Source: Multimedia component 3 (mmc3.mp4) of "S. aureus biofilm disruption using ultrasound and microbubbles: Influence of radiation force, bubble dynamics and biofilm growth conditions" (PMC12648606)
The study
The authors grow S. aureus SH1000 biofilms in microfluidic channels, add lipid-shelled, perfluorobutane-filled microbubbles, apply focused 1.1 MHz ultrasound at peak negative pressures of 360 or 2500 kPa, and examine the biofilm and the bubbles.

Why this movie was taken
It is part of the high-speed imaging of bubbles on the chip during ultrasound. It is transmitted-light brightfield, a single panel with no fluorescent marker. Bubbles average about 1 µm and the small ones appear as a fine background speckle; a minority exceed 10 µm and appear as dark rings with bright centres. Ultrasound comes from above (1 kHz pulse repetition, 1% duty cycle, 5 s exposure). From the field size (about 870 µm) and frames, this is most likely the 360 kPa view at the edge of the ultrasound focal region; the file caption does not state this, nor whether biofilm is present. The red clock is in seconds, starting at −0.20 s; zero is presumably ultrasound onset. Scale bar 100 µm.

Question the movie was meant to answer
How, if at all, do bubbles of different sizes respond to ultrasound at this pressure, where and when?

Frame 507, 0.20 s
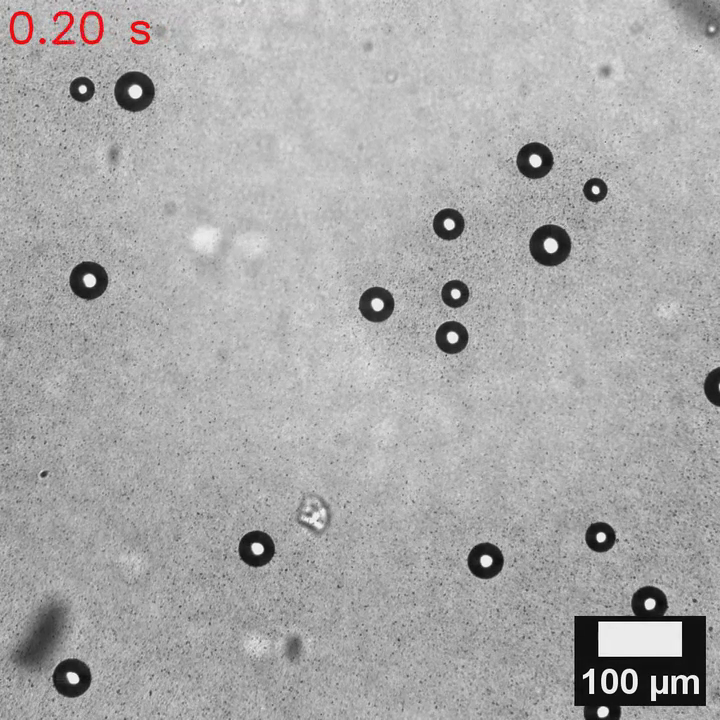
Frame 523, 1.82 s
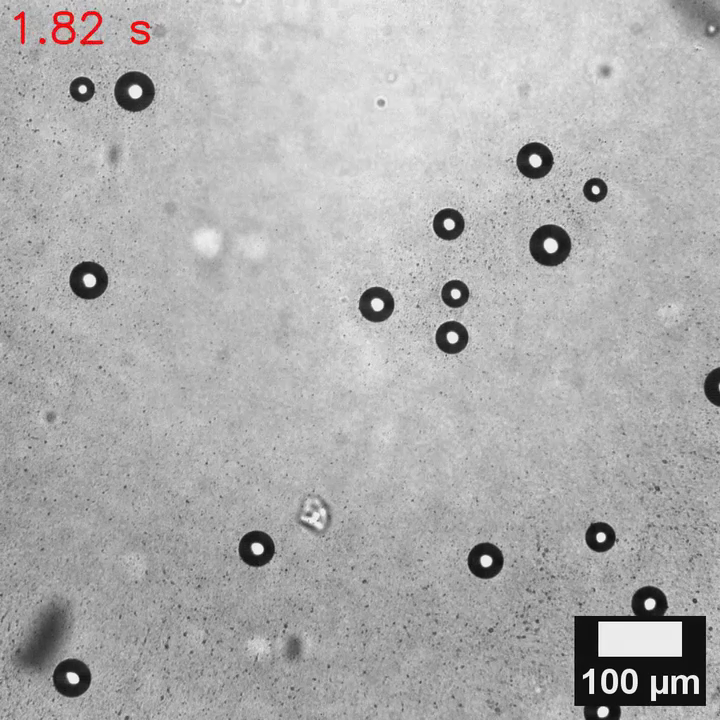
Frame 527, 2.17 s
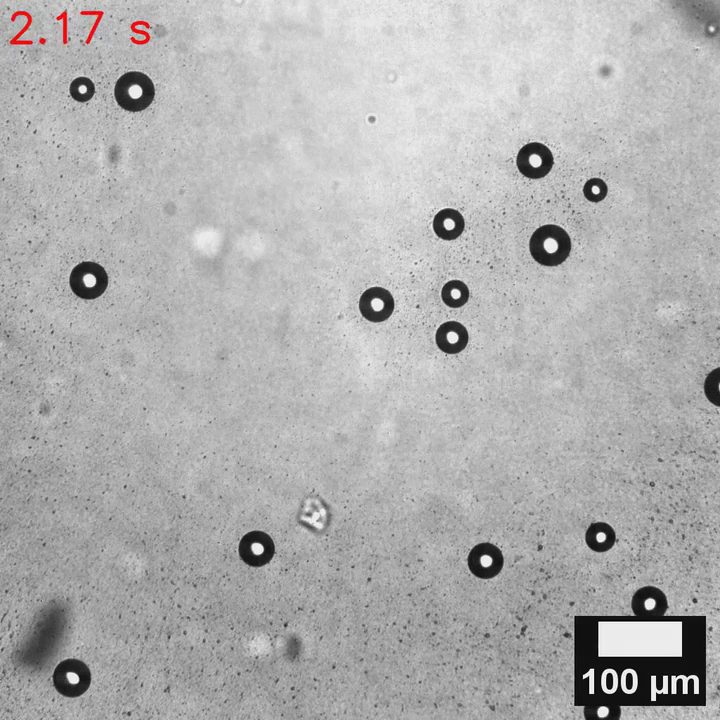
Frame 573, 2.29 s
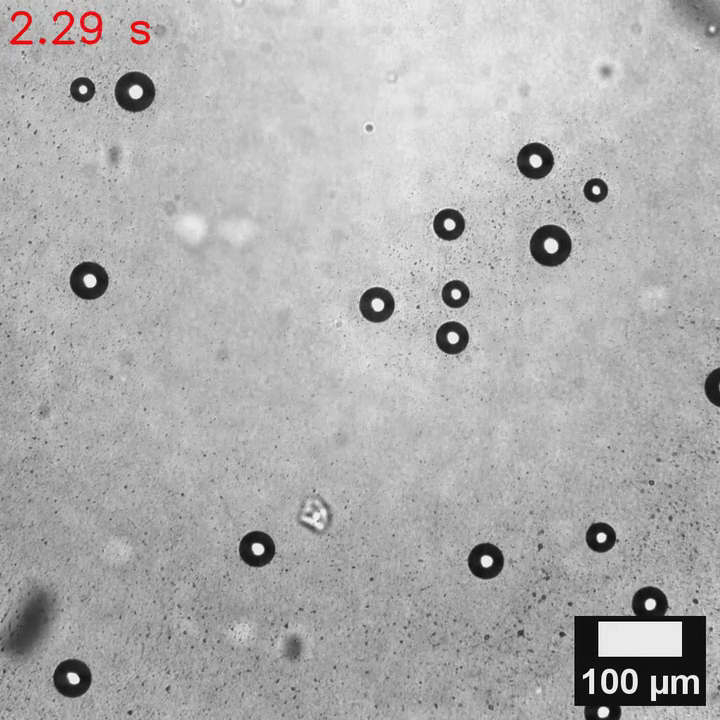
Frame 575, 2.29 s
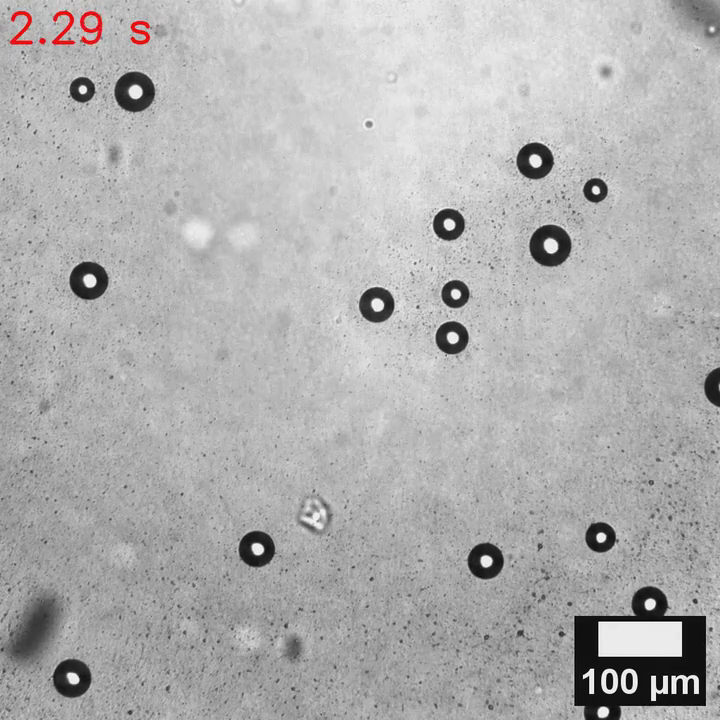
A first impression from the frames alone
Surviving small bubbles coarsen into fewer, darker dots, some in lanes midway between large bubbles. Seen: fine speckle at 0.20 s gives way to conspicuous coarse dots by 1.82 s, slight at 1.0 s, concentrated away from the large bubbles and partly in a row between neighbours. Gas loss alone would not make larger dark dots. Inference: repulsion from large bubbles herds small ones into lanes where like-sized bubbles attract and join. This would be a two-step reorganisation, in which a population too small to resonate builds bubbles nearer resonance during one exposure. The clock jumps from 0.20 s to 1.02 s to 1.82 s, so the formation itself is barely sampled.

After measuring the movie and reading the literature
Small bubbles coarsen only between large ones
Under weak ultrasound, micron-sized bubbles at the beam edge gather into coarse dots mostly midway between large stationary bubbles and hardly at all beside them, while inside the beam the small bubbles nearest a large one are those most likely to stay in view.

What these movies cannot show comes first: nothing varies the number of large bubbles or measures pressure or flow, so the cause is inferred, and fusion was glimpsed once.

The coarsening is real. In the lower field of mmc3, coarse dots go from 33-39 before ultrasound to 41 at 0.20 s, 99 at 1.82 s and 106-120 after 2.17 s, while large-bubble edges stay sharp. The unskipped wide-field movie mmc2 supplies the missing interval: coarse dots at 800-1000 um from the beam centre climb steadily from zero to 215 per mm2 by 5 s.

The lanes are marginal in mmc3 (z -2.0) but clear in mmc2. There, 221 late coarse dots lie closer to midlines between large bubbles than position-matched random points (z -8.0), whichever of five beam centres is assumed. Density rises from 5 per mm2 within 40 um of a large bubble to about 300 far from one, and 67 of 68 large bubbles with dots in their territory have more far than near; 54 had none. The pattern is absent at onset, and artificial dots are recovered equally at all distances.

The herding explanation is only partly supported. For it, small bubbles in mmc3 drift away from large ones at 5-6 um/s within 60 um soon after onset, and not before. Against it, the zone beside large bubbles in mmc2 keeps its fine speckle (0.93-1.14 of the starting count), drift there is near zero later, and 2-3 um/s is too slow to clear 40 um in 5 s. Small bubbles beside large ones are not simply removed; they fail to coarsen.

Inside the beam the first reader missed a related pattern. Speckle vanishes far from large bubbles but is retained beside them, at 11 of 11 bubbles in mmc3 and on average in mmc2. Early drift in these halos is outward, so they are remnants.

Reduced pressure around bubbles far above resonance could explain both: shelter inside the beam, weak merging beside large bubbles and mild repulsion toward midlines. A field computed from bubble positions predicts retention; its mirror image does not. Microstreaming is not excluded, and growth toward resonance is untested.

The source paper reports clustering and coalescence near the beam radius; neither its text passages nor Figs 2-4 show lanes or halos. Supplement images could not be opened. The nearest independent paper shows stepwise merging with larger bubbles attracting small ones. This is a new, quantified case of known bubble interactions, from two recordings.

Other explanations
1. Merging suppressed near large bubbles, with little herding: for, near-zone speckle persists at 0.93-1.14 while coarse dots are 5 vs 306/mm2; against, measured outward drift. 0.35 as main cause of the lanes.
2. Acoustic microstreaming around large bubbles: outward flow could collect dots at stagnation lines. No independent flow tracer, so not excluded. 0.15.
3. Coarse dots near large bubbles absorbed by them: against, drift is outward or zero and mmc3 diameters do not grow. 0.05.
4. Dots refloating from another depth: not excluded for some; would not choose midlines without repulsion; against, gradual rise. 0.1 as main source.
5. Focus change: edges do not blur. 0.02.
6. Detection bias: 98-100% synthetic recovery, though mmc2 speckle has small distance biases before ultrasound (z -5.5 inner, -3.5 outer). 0.02 for lanes.
7. Halo by attraction to large bubbles: against, drift in the inner field is outward, 7.1+-1.1 um/s within 30 um at 0.02-0.2 s. 0.05.

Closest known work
PMC12648606 (source, opened): same coalescence at the beam edge; lacks lanes, gaps and halo.
PMC13264341 (opened, passages), the nearest independent paper: 1.125 MHz short pulses every 1 ms in a microchannel; small bubbles attract, coalesce over successive pulses, and merged bubbles draw in smaller ones. Same stepwise merging; there the larger bubbles are a few um and ATTRACT, and non-moving regions occur at random.
PMC9227517 (opened, passages): microbubble clustering and bacterial dispersal, possibly by secondary Bjerknes forces; no large-bubble template reported in them.
PMC6187510 (opened, passages): primary force changes sign across resonance; cites Garbin et al. on bubbles of different diameters (not opened).
PMC10826304 (abstract only): theory of secondary Bjerknes force.
Left as new: measured position of coarsening relative to large bubbles, and the retention halo. Repulsion across resonance is textbook knowledge. Six searches of open papers only.

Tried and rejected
Lanes from mmc3 alone: at most z -2.0 at frame 541 and -1.4 at 729, so the case rests on mmc2. At 0.20 s outer fine and coarse dots in mmc3 were slightly NEARER large bubbles (z -6.3, -2.9), and mmc2 speckle at 0.05-0.2 s too (z -9.8): lanes come later. mmc2 inner coarse dots are few (16 strict; midway z -3.6), suggestive only. Fine-dot loss as proof of fusion: rejected, since mmc2 speckle rises and detection is resolution-limited. Beam sweeping dots outward: rejected, outer drift is slightly inward, about -2 um/s. Large bubbles as emptied zones: rejected, fine speckle remains. Frames 583-725 all fall at about 2.31 s, not independent. Mmc2 landmarks omit bubbles hidden by overlays. First segmentation script failed.

